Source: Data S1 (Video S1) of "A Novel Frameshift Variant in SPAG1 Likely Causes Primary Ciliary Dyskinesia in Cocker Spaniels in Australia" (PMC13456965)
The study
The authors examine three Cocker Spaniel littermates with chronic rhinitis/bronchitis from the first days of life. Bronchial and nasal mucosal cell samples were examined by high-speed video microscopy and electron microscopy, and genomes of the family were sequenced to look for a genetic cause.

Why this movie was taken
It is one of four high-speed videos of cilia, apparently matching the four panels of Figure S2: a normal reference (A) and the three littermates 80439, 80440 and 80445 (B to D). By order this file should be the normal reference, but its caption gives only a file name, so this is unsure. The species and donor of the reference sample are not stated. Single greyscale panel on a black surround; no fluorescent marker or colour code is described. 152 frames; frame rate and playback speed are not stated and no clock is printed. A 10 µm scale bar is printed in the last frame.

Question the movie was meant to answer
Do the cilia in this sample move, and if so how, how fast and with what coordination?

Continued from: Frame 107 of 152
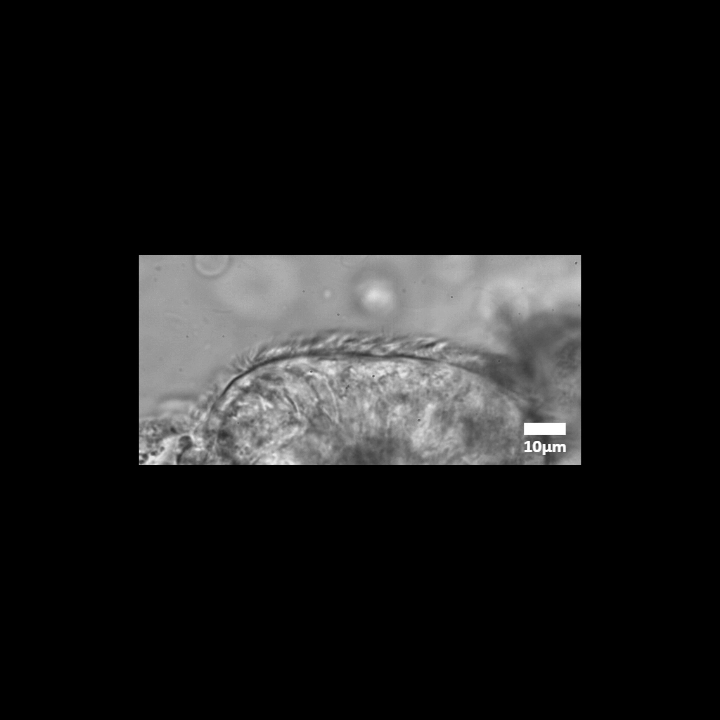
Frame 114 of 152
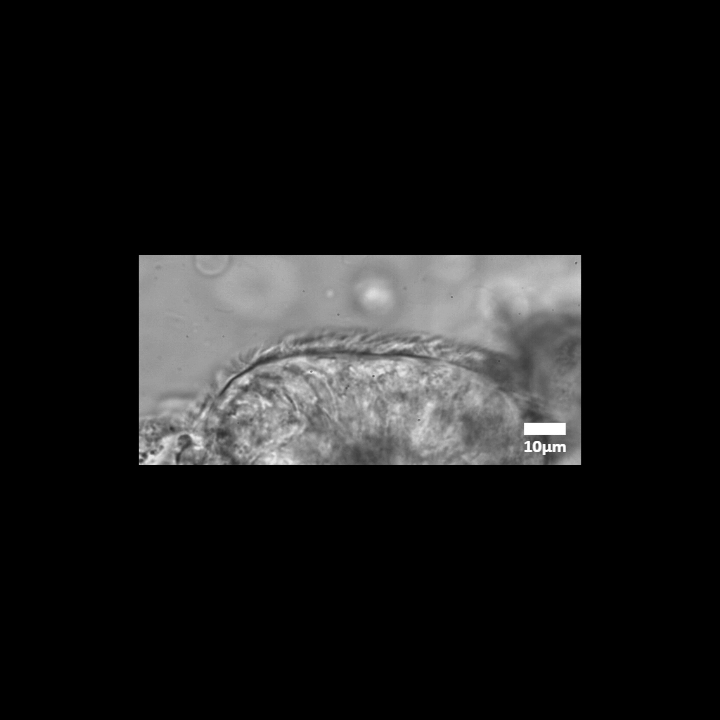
The cilia on the shoulder are probably finishing their flankward stroke while those just down the slope are still being cocked. On the crown side, the curved shafts of frame 107 become longer, smoother arches leaning flankward, the coat is lower there, and dark material thickens against the apical border, probably shafts bent down together, much like the low bundle of frame 14. On the outer slope, separate shafts instead lie farther back, bowed away from the flank. Dynein-driven sliding has therefore probably reached the end of one half-cycle on the shoulder and of the opposite half on the slope.

The boundary between the two leans lies within a few micrometres, so neighbouring cells are close to half a cycle apart. The crown's even bundles split into finer ones; the shared alignment there was brief. Two dark crown bundles shift another 2 to 3 µm away from the flank, continuing the metachronal course.

The whole tissue settles back by about 0.2 µm. A suspended particle drifts about 0.6 µm flankward, with no clear surge during the shoulder's stroke, so these cilia cannot be singled out as its driver.

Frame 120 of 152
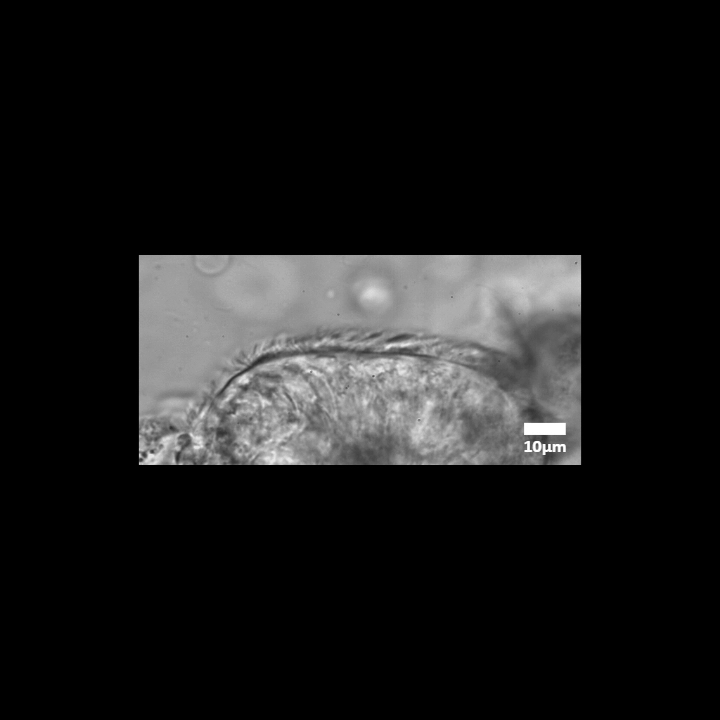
The cilia where the slope meets the crown complete their cocking. The outermost shafts spread into distinct, outward-bowed curves, clearest at the end, with those nearer the crown more upright, while dark material stays low on the border beside them. This fan closely repeats that of frame 66, a little under 55 frames earlier, as expected of a regular dynein-driven cycle. The outermost cilia begin to edge flankward late in the interval.

On the crown nearer the flank, cilia are probably being drawn together at one point in their beat. Over the first two thirds of the interval, a dark, flankward-slanting bundle builds at tip height above a bright gap in the coat. The gap then narrows while the bundle persists. It forms just on the side that the bundle of frame 107 was moving toward, so it is probably the next group of cilia to enter that bend, although the handover itself is not continuous. Once formed, it shifts about 2 µm away from the flank.

A suspended particle barely advances, adding little evidence of transport.

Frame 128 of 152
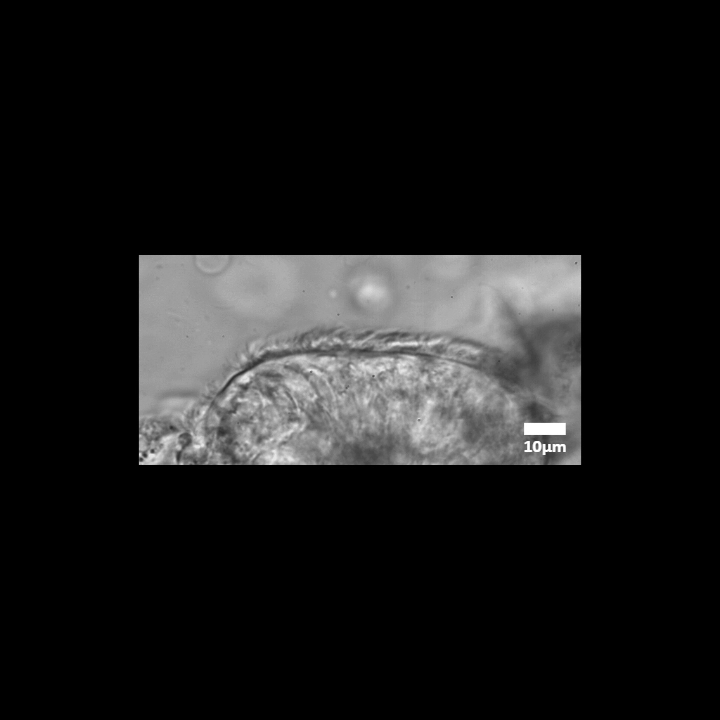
The cilia where the slope meets the crown release their cocked fan into a flankward stroke. The outermost shafts, bowed away from the flank at the start, swing flankward together by about 2 to 3 µm and by the end stand as a smaller, more upright tuft, with dark material still low on the border beside them. This is probably the effective stroke, and it follows the sweep near frame 72 by about 54 frames, so dynein activity is switching at a fairly steady interval.

The cilia nearest the flank are probably also being swept together. In the first third of the interval, their low, speckled coat resolves into a long, smooth arch that rises from the apical border and curves over toward the flank. Its visible lower edge then creeps about 1 to 2 µm flankward, so the bend does not travel the same way at every site.

The crown's dark bundle instead persists, lengthening into low streaks as it shifts about 2 µm away from the flank. A suspended particle drifts about 0.6 µm flankward, still not proof of transport.

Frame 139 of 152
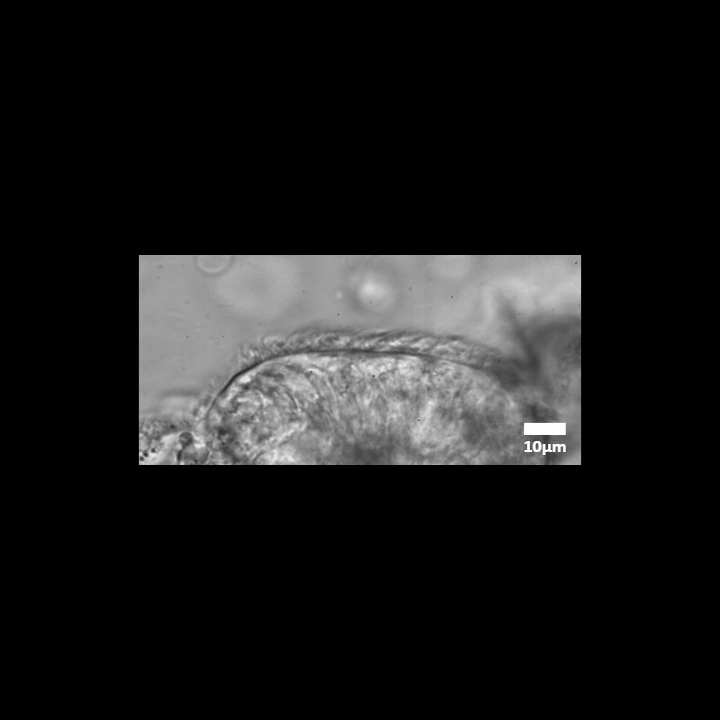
The cilia where the slope meets the crown carry their flankward stroke to its later part. The outermost shafts shorten into points, re-emerge around mid-interval as small hooked tips that are still bowed a little away from the flank, then continue flankward, and the outer edge of the fringe is displaced the same way. Meanwhile, the dark material low on the border thins, probably as bent-down shafts rise. By the end, the shafts look upright and speckled and the coat is about as tall as it has been, as expected of extended cilia in an effective stroke. The hooked tips could be shafts passing partly out of the focal plane.

Toward the flank, the bright gap and smooth arch of frame 128 fill with evenly slanted bundles and finer points. The bright and dark bands on this part of the crown all move about 2 to 3 µm away from the flank, so the crest resumes its usual course, against the direction of the stroke.

A particle near the crown drifts flankward by about 1.5 µm while a more distant one moves less, again weakly favouring ciliary pumping, with their depths unknown.

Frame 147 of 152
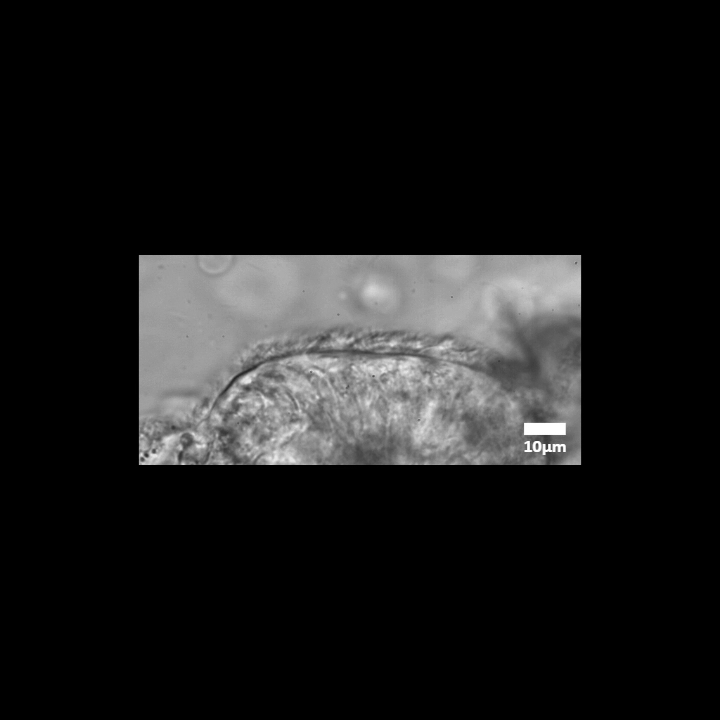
The cilia where the slope meets the crown are probably ending their flankward stroke. Their separate shafts gather by mid-interval into a denser tuft tilted flankward, then become a paler, speckled fringe with only a faint haze at its outer edge, over an almost still border. The outermost cilia stop moving flankward early and begin to draw back, while those slightly nearer the crown are still sweeping forward, so the turn from stroke to recovery is staggered between neighbours. The end posture resembles that of frames 92 to 95, about 53 frames earlier, which supports a repeating, dynein-driven cycle. The haze suggests that some shafts have also left the focal plane.

On the near crown, a dark, flankward-slanting bundle builds gradually in the second half, running from the border to tip height. Cilia there are probably overlapping as they reach a similar bend. The bright gap next to it moves about 3 µm away from the flank. Nearer the flank, the evenly slanted bundles of frame 139 loosen over a bright gap, so the alignment was brief.

A particle above the crown drifts about 1 µm flankward, while a more distant one moves about half as far, again weakly favouring ciliary pumping.

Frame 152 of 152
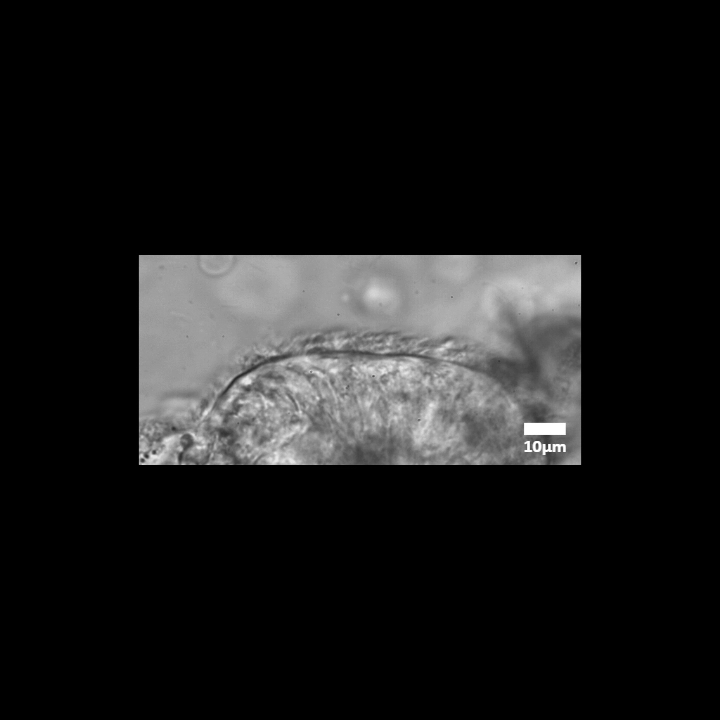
The cilia where the slope meets the crown are probably entering recovery after their flankward stroke. Their pale fringe first shows fine, separate shafts, then shrinks within a few frames to short, dark, speckled points as dark material thickens along the apical border. Shafts folding low or sweeping out of plane would fit, as at frame 32. On the near crown, the slanted bundle of frame 147 separates into a dark tip-height tuft and a low streak, so its cilia no longer share one bend. Particles again drift flankward, the nearer one by roughly 0.7 µm.

Overall, these cilia are motile and bend out and back rhythmically, as expected of working dynein, with a cycle of about 55 frames on the slope and shoulder and a longer one on the crown. Neighbours are phase-shifted, and crests repeatedly cross the crown away from the flank, against a common flankward lean and probable stroke, so beating is probably metachronal there. Wholesale immotility is excluded here; a normal reference would fit, but subtle defects, beat frequency and true mucus transport remain undetermined without a frame rate or the sample's identity.

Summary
Airway multiciliated cells anchor their cilia in a shared apical border, and axonemal dynein bends them by sliding doublet microtubules. The coat stands about 5 µm tall, and its cilia bend out and back throughout the movie.

Where the slope meets the crown, the outermost cilia sweep flankward up to about frame 23, near frames 62–80 and again near 116–140, probably the effective strokes. They swing back near frames 40–55 and 90–115, bowed away from the flank, and stand cocked as a fan near frames 66 and 120. The cycle takes about 55 frames there and on the shoulder. The crown repeats more slowly, mostly in about 60–80 frames. The slope and the adjacent shoulder are roughly half a cycle apart.

On the crown, dark bundles of overlapping cilia move away from the flank at about 0.1–0.25 µm per frame; one crosses about 9 µm between frames 1 and 53. This is probably a metachronal wave running against the flankward stroke. Small particles drift flankward, probably helped by the cilia, although bulk flow could contribute. Times are frame numbers because no frame rate is given.

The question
Largely answered for motion and coordination, not for speed. The cilia move: flankward and return sweeps alternate, with repeats near frames 66 and 120. Curved shafts argue against rigid pivoting, so bending looks active and probably has separate effective and recovery phases, though no single shaft could be followed. Beat frequency would be the capture rate divided by roughly 55–80, if every captured frame was kept. Neighbours are ordered in phase: crests travel one way along the crown, the antiplectic pattern if the stroke is flankward, which models find best for transport [PMC5845650]. Order along the slope is unclear. Wholesale immotility is excluded. The three companion movies show no comparable rhythmic band confined to the cilia, and in one the main coat is nearly still, so a normal reference fits; these frames still cannot identify the sample or exclude a subtle defect.

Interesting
1. A small particle above the crown moves about 14 µm flankward between frames 1 and 152 and nearer the coat by about 3 µm, while a ring-shaped one moves about 4 µm. A larger out-of-focus body instead sways about 2 µm back and forth, flankward around frames 32, 92 and after 139. Cilia may be pumping fluid in pulses. Confidence is low to moderate, as depths are unknown. Bead tracking at known depths, before and after stopping the cilia, would test it.

2. The cycle seems to lengthen from about 55 frames on the slope to about 75 nearer the flank. Neighbouring cells may have different intrinsic beat rates and be only locally entrained by fluid coupling. Confidence is low to moderate, because only two to three cycles are seen. Longer recordings with kymographs at fixed sites would decide.

3. The whole tissue, with debris at its foot, shifts about 1 µm flankward by frame 42, returns by frame 60, and repeats more weakly near frames 100 and 152. Every part moves together, and the rhythm is close to that of the beat. Ciliary recoil of a loosely held clump, flow or stage movement could cause it. Confidence in the shift is high, in its cause low. Repeating with a dynein inhibitor would test it.

